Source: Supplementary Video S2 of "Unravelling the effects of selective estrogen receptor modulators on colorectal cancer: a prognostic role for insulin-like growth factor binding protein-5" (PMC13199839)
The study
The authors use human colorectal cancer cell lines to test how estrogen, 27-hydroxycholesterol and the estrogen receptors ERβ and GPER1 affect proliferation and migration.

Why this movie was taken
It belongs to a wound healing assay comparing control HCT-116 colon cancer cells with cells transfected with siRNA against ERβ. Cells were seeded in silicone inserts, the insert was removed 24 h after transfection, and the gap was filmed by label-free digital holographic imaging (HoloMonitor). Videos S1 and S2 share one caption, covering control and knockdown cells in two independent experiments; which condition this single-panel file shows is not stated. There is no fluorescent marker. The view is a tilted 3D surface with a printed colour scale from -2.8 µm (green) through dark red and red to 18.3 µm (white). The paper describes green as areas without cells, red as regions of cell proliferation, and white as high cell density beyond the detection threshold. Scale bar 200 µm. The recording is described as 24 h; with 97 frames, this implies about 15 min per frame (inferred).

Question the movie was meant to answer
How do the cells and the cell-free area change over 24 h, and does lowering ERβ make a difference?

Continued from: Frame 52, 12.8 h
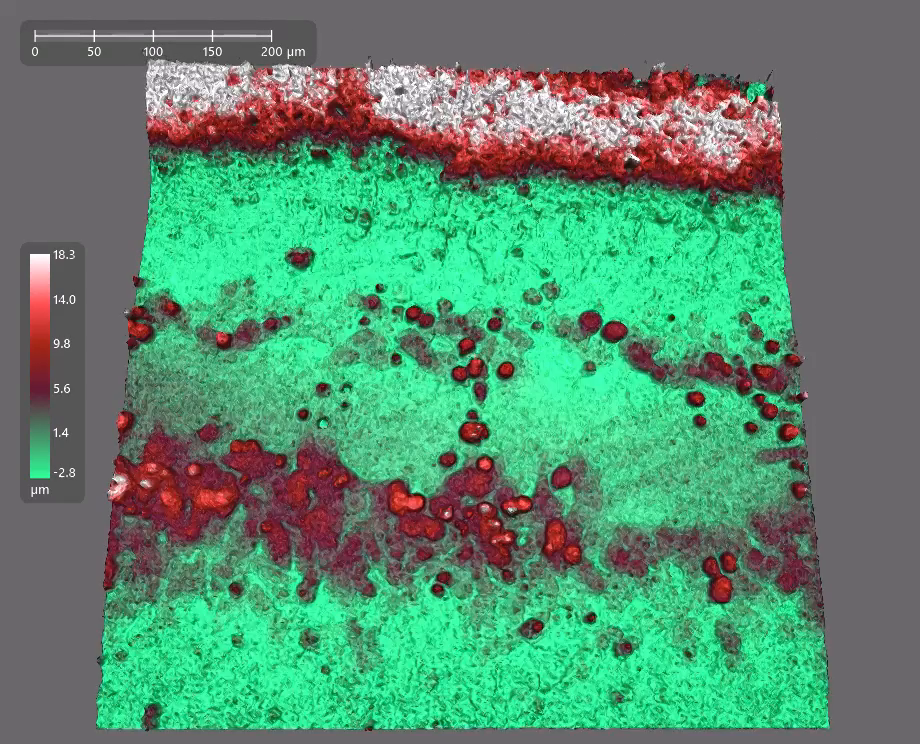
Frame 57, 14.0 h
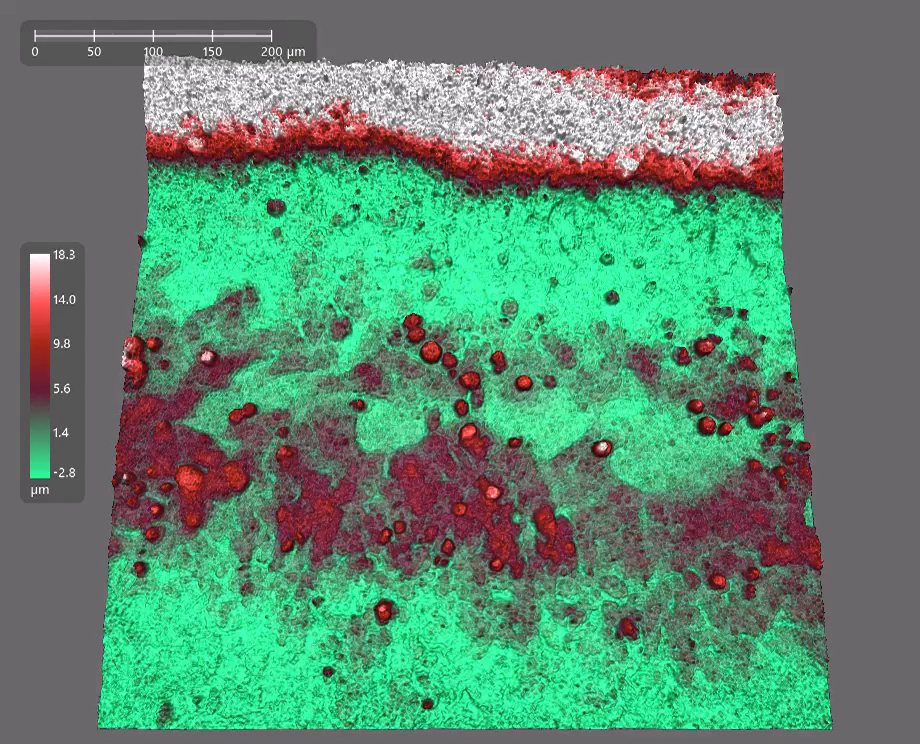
The bare strip is closing fast from both sides as the two fronts near contact. The opposing epithelial band gains about 30 µm along the stretch beside its central finger, where its edge becomes a smooth concave arc between leading points. Such arcs suggest junction-linked cells under tension, perhaps with a contractile actin cable, though that cannot be seen; in MDCK sheets, cells at concave edges favour this purse-string mode and those at convex edges crawl (PMC12527913). The finger begins as two thin processes around a narrow slit, with round bodies at its tip from 13.0 h, then fills into one broad lamella by 14.0 h.

The near front's row of flat cells widens toward that band by about 25 µm, and low bridges divide the smooth bare strip into pockets. Between pockets only about 60 µm or less separates the two edges. The textured layers behind both rows are continuous, so this strip is the true wound and the tall margin farther back is not its edge.

The apparent height of the last step is least certain, because the sheet interior saturates abruptly at 14.0 h, suggesting a height-baseline shift.

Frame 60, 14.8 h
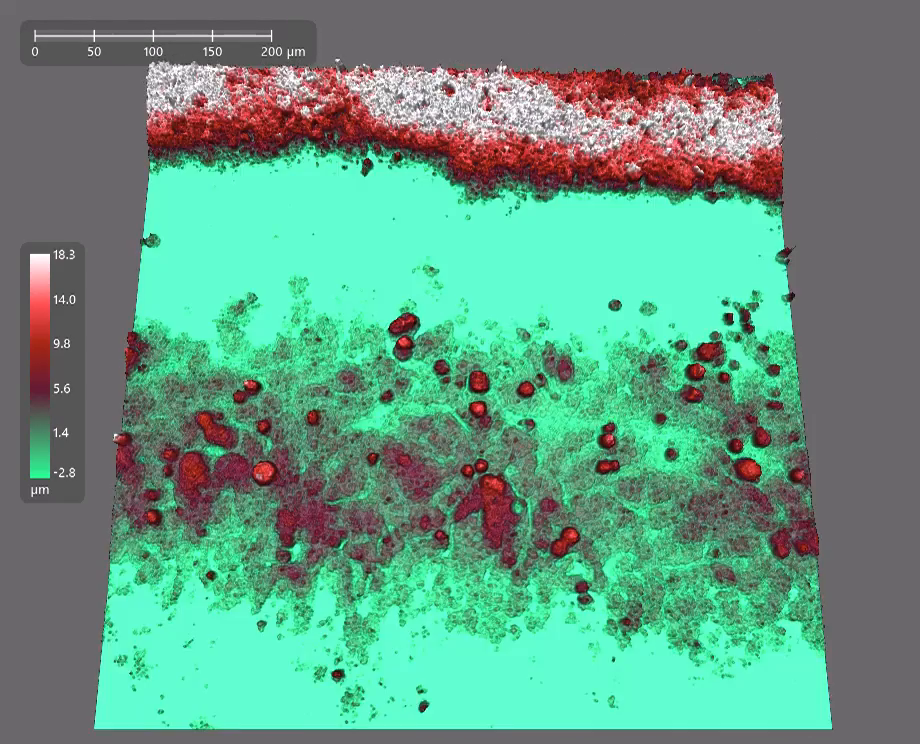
The two epithelial fronts are now meeting along much of the bare strip, turning it into a thin, nearly continuous layer. The pocket beside the central finger shrinks step by step to a narrow slit, while low cells bridge parts of the wider pocket, which still has clear openings. Leading lamellae are probably touching and beginning to build junctions, and the thin seams between patches may be contacts not yet sealed.

The band also loses height, mostly within 15 min at 14.2 h. Flattening after contact could contribute, but so abrupt a drop fits a baseline shift better. At 14.8 h the surroundings hit the scale's floor, so the ragged outer edges are not margins: fine texture filled those areas just before, and they are most likely dense cells reading at the bottom of the range.

A tall round body holds its place in the pocket until 14.5 h, then smaller bodies, about 25 µm apart, occupy its site. This could be division, or drifting bodies replacing it.

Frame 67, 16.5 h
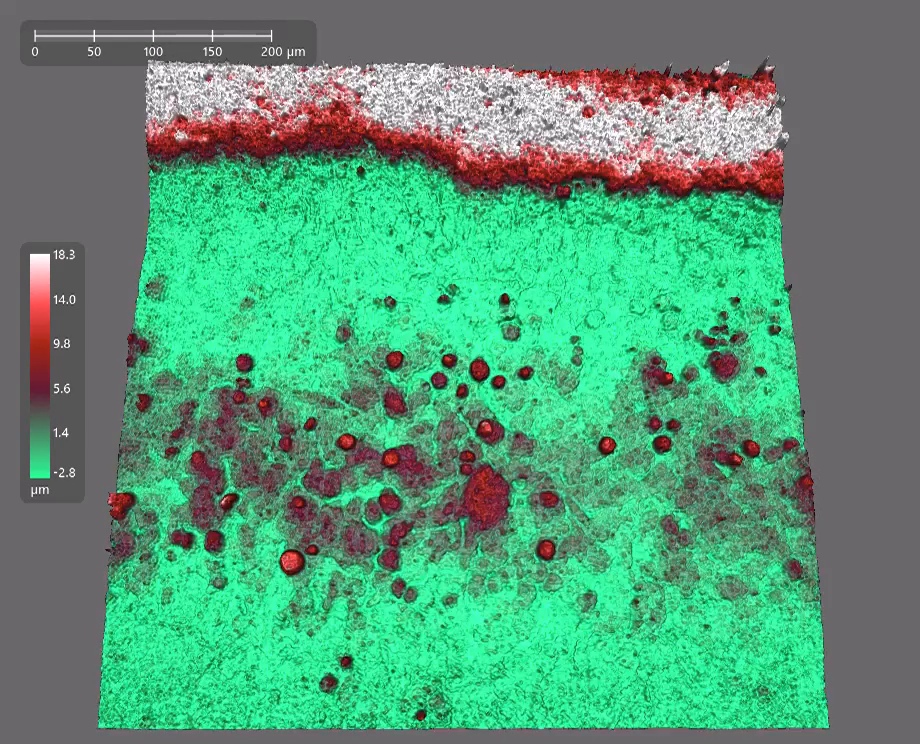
The joined cell layer is now remodelling rather than advancing: the wound is essentially bridged. Low cells fill the wider pocket, and from about 15 h no sizeable patch of the smooth bare texture is left in the former strip. The long slit beside the central finger breaks up, as expected if lamellae meet and build junctions. Thin bright seams remain between cells, and around the rounded cells on the finger's other side they even look wider by 16.5 h, so contacts may be loosening there.

The finger's thick, branched mass draws into a compact mound by 15.5 h and keeps its place. Cells are probably piling up and tightening their cadherin junctions, although settled cells could add to it.

Several tall round bodies also stay put. One, beside the layer, appears at 15.5 h and holds its site as a smooth sphere about 21 µm across, as an attached cell rounded up for mitosis would; none visibly splits yet. Others still come and go.

The ragged outer edges vanish at 15.0 h when the height baseline lifts. The areas beyond carry the same fine texture that travelled in behind each front, so they are continuous cell layers.

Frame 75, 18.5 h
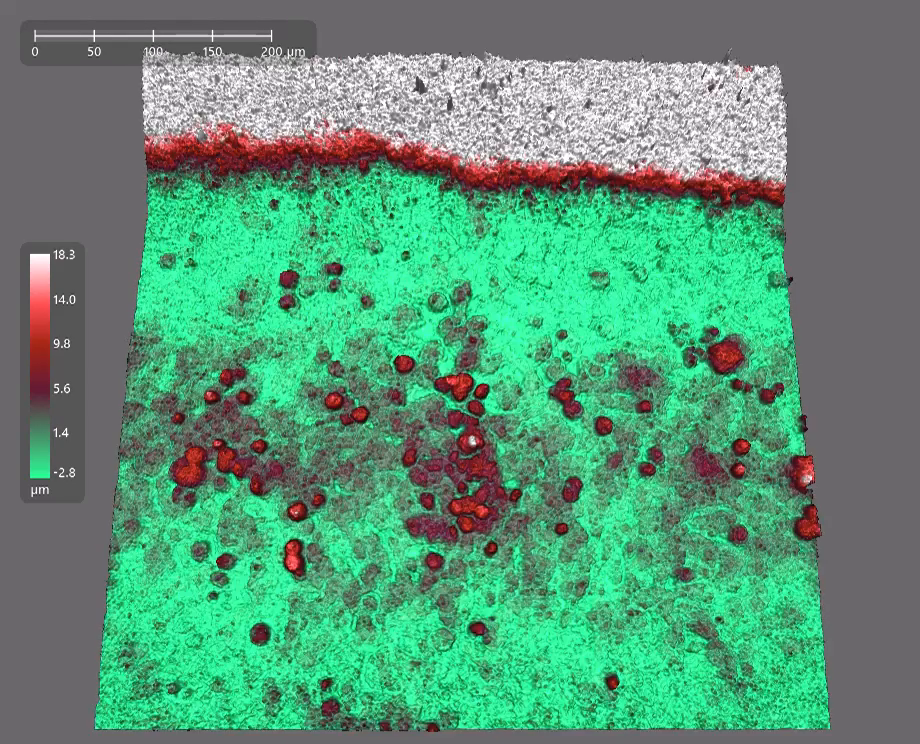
The joined layer is sealing further while at least one cell on it divides. The tall round cell beside the layer has held its place as a single sphere about 21 µm across since 15.5 h and is still one at 17.0 h. By 17.2 h two equal, smaller round bodies occupy its site, each about 16 µm across, so together they roughly conserve its volume. They stay in contact through 18.5 h while turning about each other. That is mitotic rounding followed by cytokinesis, with daughters still to respread. A second tall cell brightens, then gives way to a pair about 25 µm apart at 18.0-18.2 h, a weaker case. Other anchored round cells do not split.

The compact mound loosens from 16.8 h into a ridge of rounded bodies, so my tightening-junction reading looks doubtful; cells may be rounding up, or settled ones rearranging on top.

The slits beside it largely close, and an opening seen at 17.2 h is nearly gone by 18.2 h. The layer looks flatter from 18.2 h, which suggests spreading, but the sheet's interior saturates again by 18.5 h, so a baseline shift may contribute.

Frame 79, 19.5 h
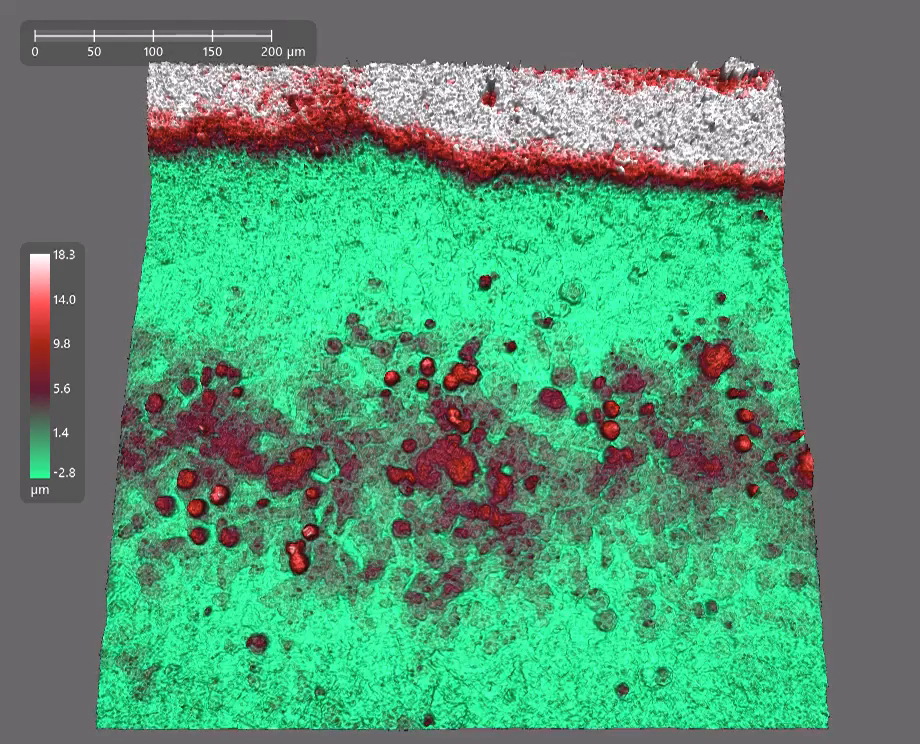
The joined layer is thickening into smoother, more connected masses, so the flattening I saw at 18.2 h has not lasted. On one side, a cluster of rounded bodies gives way to a broad patch by 19.0 h, which persists as an irregular ridge. The ridge beside the former finger likewise merges into a compact mound by 19.5 h. Cohesive HCT-116 cells may be tightening contacts and piling up, as they do in multilayered colonies, although settled cells could be joining them. The thickening outlasts a drop in the tall sheet's measured height, so a uniform baseline shift cannot explain it. Thin seams remain between cells.

The two daughters stay anchored and in contact, and look almost like one body at 19.2 h before reappearing as two, probably because one turns over the other. They have not respread more than two hours after separating. That is slow for daughters on open substrate, but these sit on a crowded layer with little free surface, so a delay is plausible.

Several round bodies gather nearby mainly after 19.0 h, again suggesting flow.

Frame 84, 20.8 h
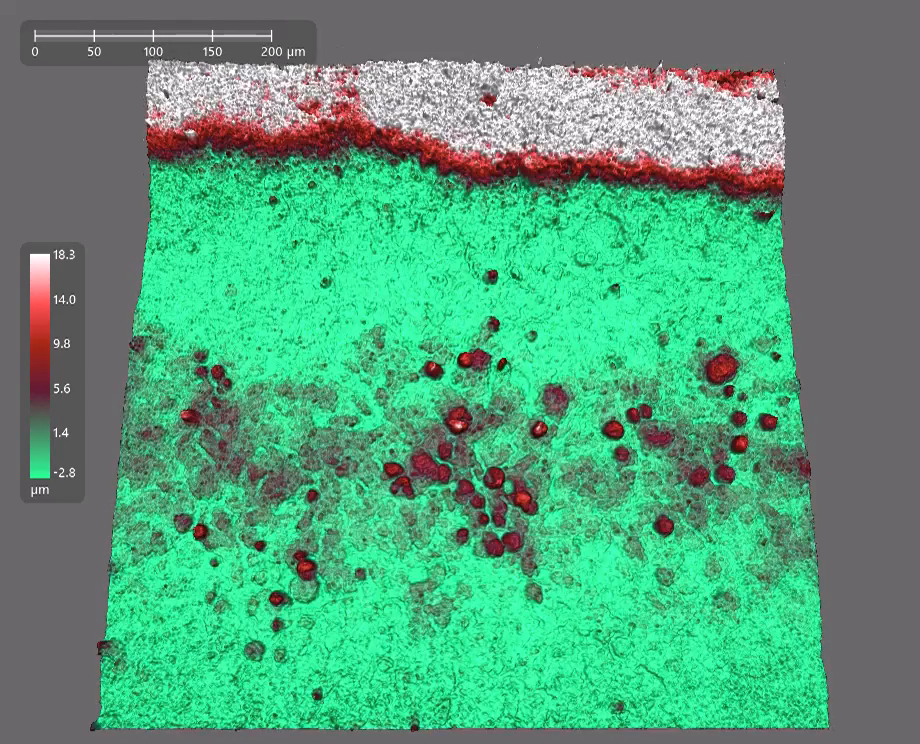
The joined layer keeps its position, but its thick masses come apart again, so the smooth, compact state at 19.5 h was temporary. The mound beside the former finger lowers by 19.8 h, breaks into a ridge with rounded bodies by 20.2 h, and by 20.8 h is a small core beside a trail of separate round bodies. Stable cadherin-based compaction would not normally undo itself this fast, so much of the mound was probably loosely piled or settled cells; rounding up of attached cells is also possible. The ridge on the other side fades too, but the height baseline rises at 20.5 h and falls by 20.8 h, so neither its thinning nor the apparently wider seams prove retraction.

At the site of the division, two touching bodies are still present at most times, now unequal in apparent size, while other round bodies drift in beside them from 19.8 h. One daughter may be flattening first, but the newcomers make individual identities uncertain. One large irregular clump stays anchored and becomes rounder, perhaps as its cells tighten together. Elsewhere, round bodies disperse within 15 min, consistent with flow.

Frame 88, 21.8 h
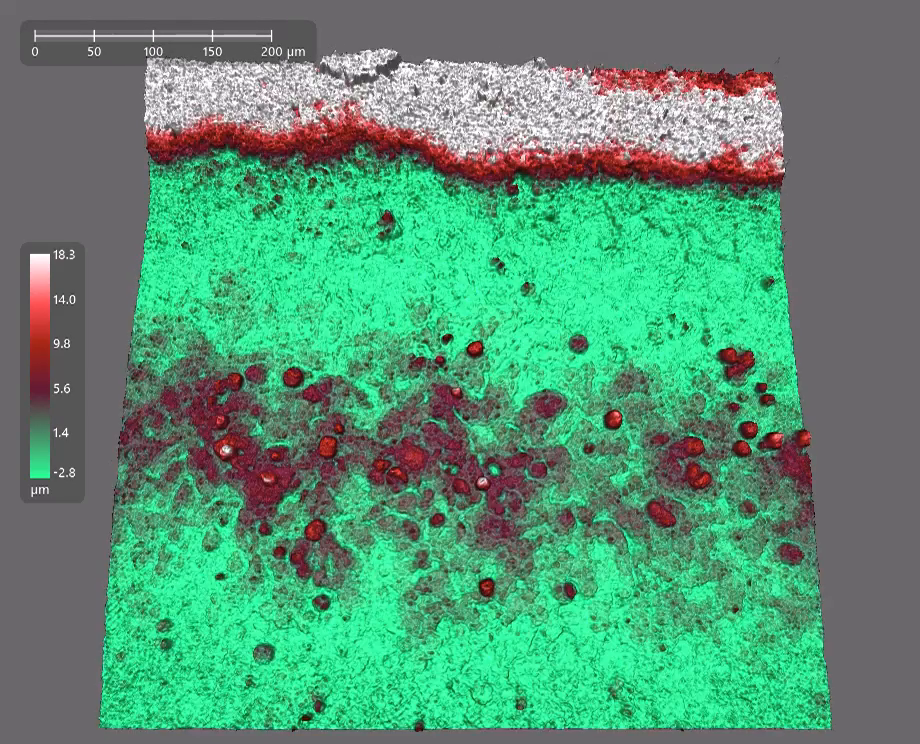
The joined layer is thickening and knitting together again. On the side away from the former finger, separate patches link into a ridge from 21.0 h and a broad, branched mass by 21.8 h, with fewer low seams between them. Neighbouring cells are probably rebuilding contacts and piling up, as this cohesive line does. The last step is abrupt, however, and tall bodies appear on the ridge, so settled cells or a baseline shift may add height; the wider faint fringe is likewise not proof of advance.

Beside the finger, the trail of round bodies is gone by 21.2 h, while a low patch there persists. Drift is likelier than respreading at that speed. At the site of the earlier division, the tall pair is last seen at 21.0 h and is replaced by 21.2 h by a roughly 60 µm ring of low cells, which stays put. Spreading cells, perhaps including the daughters, would look like this, but the daughters cannot be followed into it.

One anchored mass and two adjacent rounded cells hold position without dividing. The large clump breaks into a lumpy cluster, so my tightening reading was wrong.

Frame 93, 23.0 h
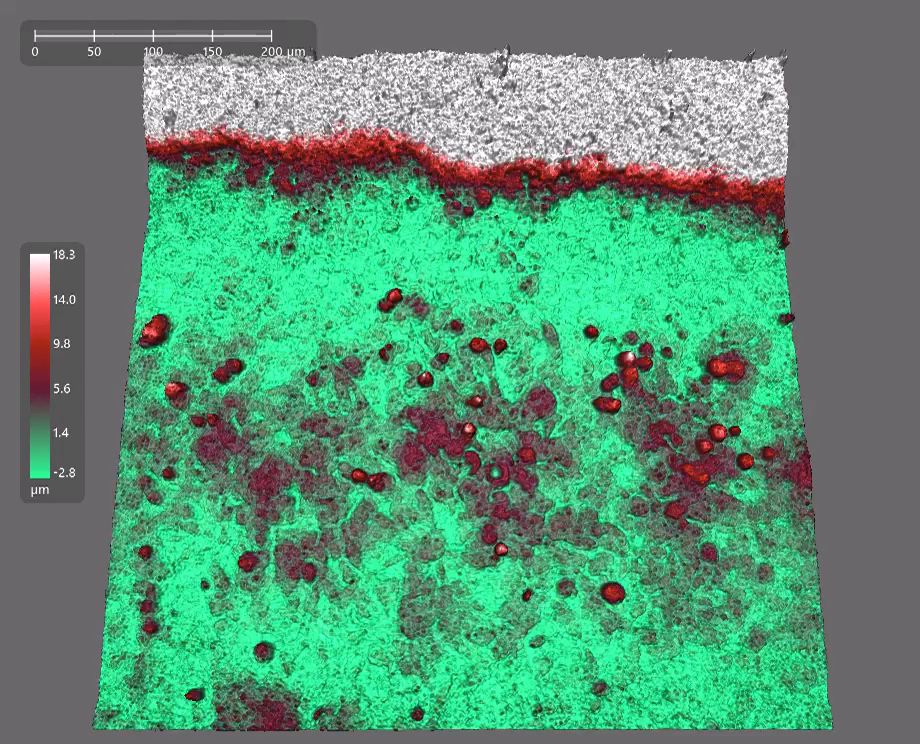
The joined layer is holding its position while its thickness fluctuates; the wound was already bridged, so no front remains to advance. The ridge away from the former finger thins by 22.2 h, rebuilds by 22.5 h and breaks into lower islands by 23.0 h. That reversal makes my knitting-together reading doubtful: settled cells and baseline shifts probably account for much of it, although loosening contacts could contribute.

A firmer change involves one of the rounded cells beside the anchored mass. It keeps its place, becomes linked to the mass from 22.5 h and is lower by 23.0 h without splitting. It is probably respreading and building contacts with its neighbours. The lumpy clump nearby also stays put, becoming a compact pair with a low skirt, perhaps spreading lamellae.

Another round-bodied cluster persists at the layer's edge from 22.2 h, so some drifting cells may have lodged there.

On the far side, a low patch grows from 22.2 h, perhaps dense cells there becoming measurable. The fringe along the tall margin appears only at 23.0 h, as its interior saturates, so it does not show migration.

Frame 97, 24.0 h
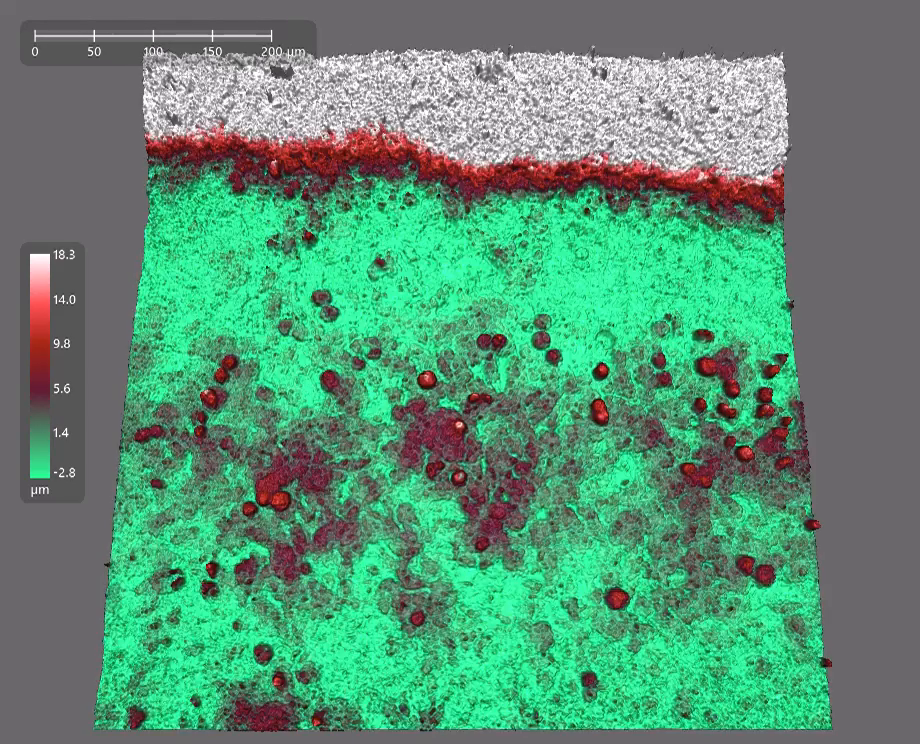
The movie ends with the two original sheets joined into one layer that is still remodelling. Where the bare strip was, cells with visible outlines now lie everywhere between thicker islands; no sizeable stretch of smooth, bare substrate remains, though small openings between cells cannot be excluded. Away from the former finger, two thick patches link by 23.5 h and stay joined through 24.0 h, while a low bridge forms towards a third. Cohesive HCT-116 cells are probably rebuilding junctions there, though this ridge has reversed before. The tall knob at its edge arises mainly in the last half hour, as nearby round bodies shift, so settled cells are likelier than piling up or division.

The anchored mass, one adjacent rounded cell and a large round body hold position without splitting. The lumpy clump's pair separates over its low patch, so I cannot maintain that it was spreading lamellae. Elsewhere, round bodies keep regrouping with flow.

The tall margin's fringe shrinks back, confirming that it was not migration. Over the recording the wound closed by about 15 h and one division was resolved. With the condition unstated, this file alone cannot show what lowering ERβ does.

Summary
HCT-116 cells are cohesive epithelial cells: in a gap, front-row cells normally extend actin-rich lamellipodia and pull followers through junctions, while division adds cells. Here two sheets crawled towards each other and closed the wound by about 15 h. From about 1 h a low, finely textured layer spread out from the near sheet at roughly 18 µm/h; the opposing front entered the view from about 3 h and advanced at roughly 15-20 µm/h. The bare strip between them narrowed from about 290 µm at 6.5 h to 165 µm at 10.5 h and 60 µm at 14.0 h. The tall margin seen at the start stopped by about 5 h, but it marks a height change inside the layer, not the wound edge. The opposing front pushed out a finger from 10.8 h and formed concave arcs before contact. Afterwards the joined layer remodelled: mounds formed and dispersed, and one round cell divided between 17.0 and 17.2 h. Most rounded bodies shifted too fast for crawling and are probably unattached cells or debris.

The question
The cell-free area shrinks steadily from both sides and is essentially gone by about 15 h. Distances assume a square field and are good to perhaps 10-20 µm. The steady, connected advance points mainly to collective migration; one clear division shows that cells also proliferate, but drifting bodies prevent a division count. Green cannot be read as cell-free, because crowded flat cells also read near the bare height; texture separates them. Whether lowering ERβ matters stays open. Among the paper's four recordings, each labelled pair holds one that closes at about 15 h (this file and one labelled S1) and one that closes at about 21-24 h. However, the late closers start with both margins at or beyond the limits of the view, and their fronts arrive later; once in view, their opposing fronts move at a similar 18 µm/h and their near fronts at about 12-13 µm/h. So starting gap or delay may explain much of the difference, and none of the files states its condition. In other work, parental HCT116 cells had no detectable ERβ by western blot (PMC5173124), so knockdown needs its own check.

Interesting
First, the fronts moved at nearly constant average speed for over 12 h, yet locally by fingers and arcs. This could reflect leader cells alternating with junctional tension; in MDCK sheets concave edges favour purse-string contraction (PMC12527913). I am confident of collective movement, less so of the mechanism. Live actin and E-cadherin reporters, with myosin inhibition, would test it.

Second, a sphere about 21 µm across became two equal bodies of about 16 µm, which stayed in contact and rounded for over two hours. Crowding after closure may delay respreading of daughters. I am fairly confident of the division, less so of the reason. A histone reporter, comparing daughters before and after closure, would test it and give true division rates per condition.

Third, mounds formed and loosened within hours, for example at 19.5–20.8 h, suggesting unstable cell–cell adhesion or merely settled cells. Confidence in an adhesion change is low. Confocal imaging of membrane, nuclei and E-cadherin, with and without washing, would distinguish them.

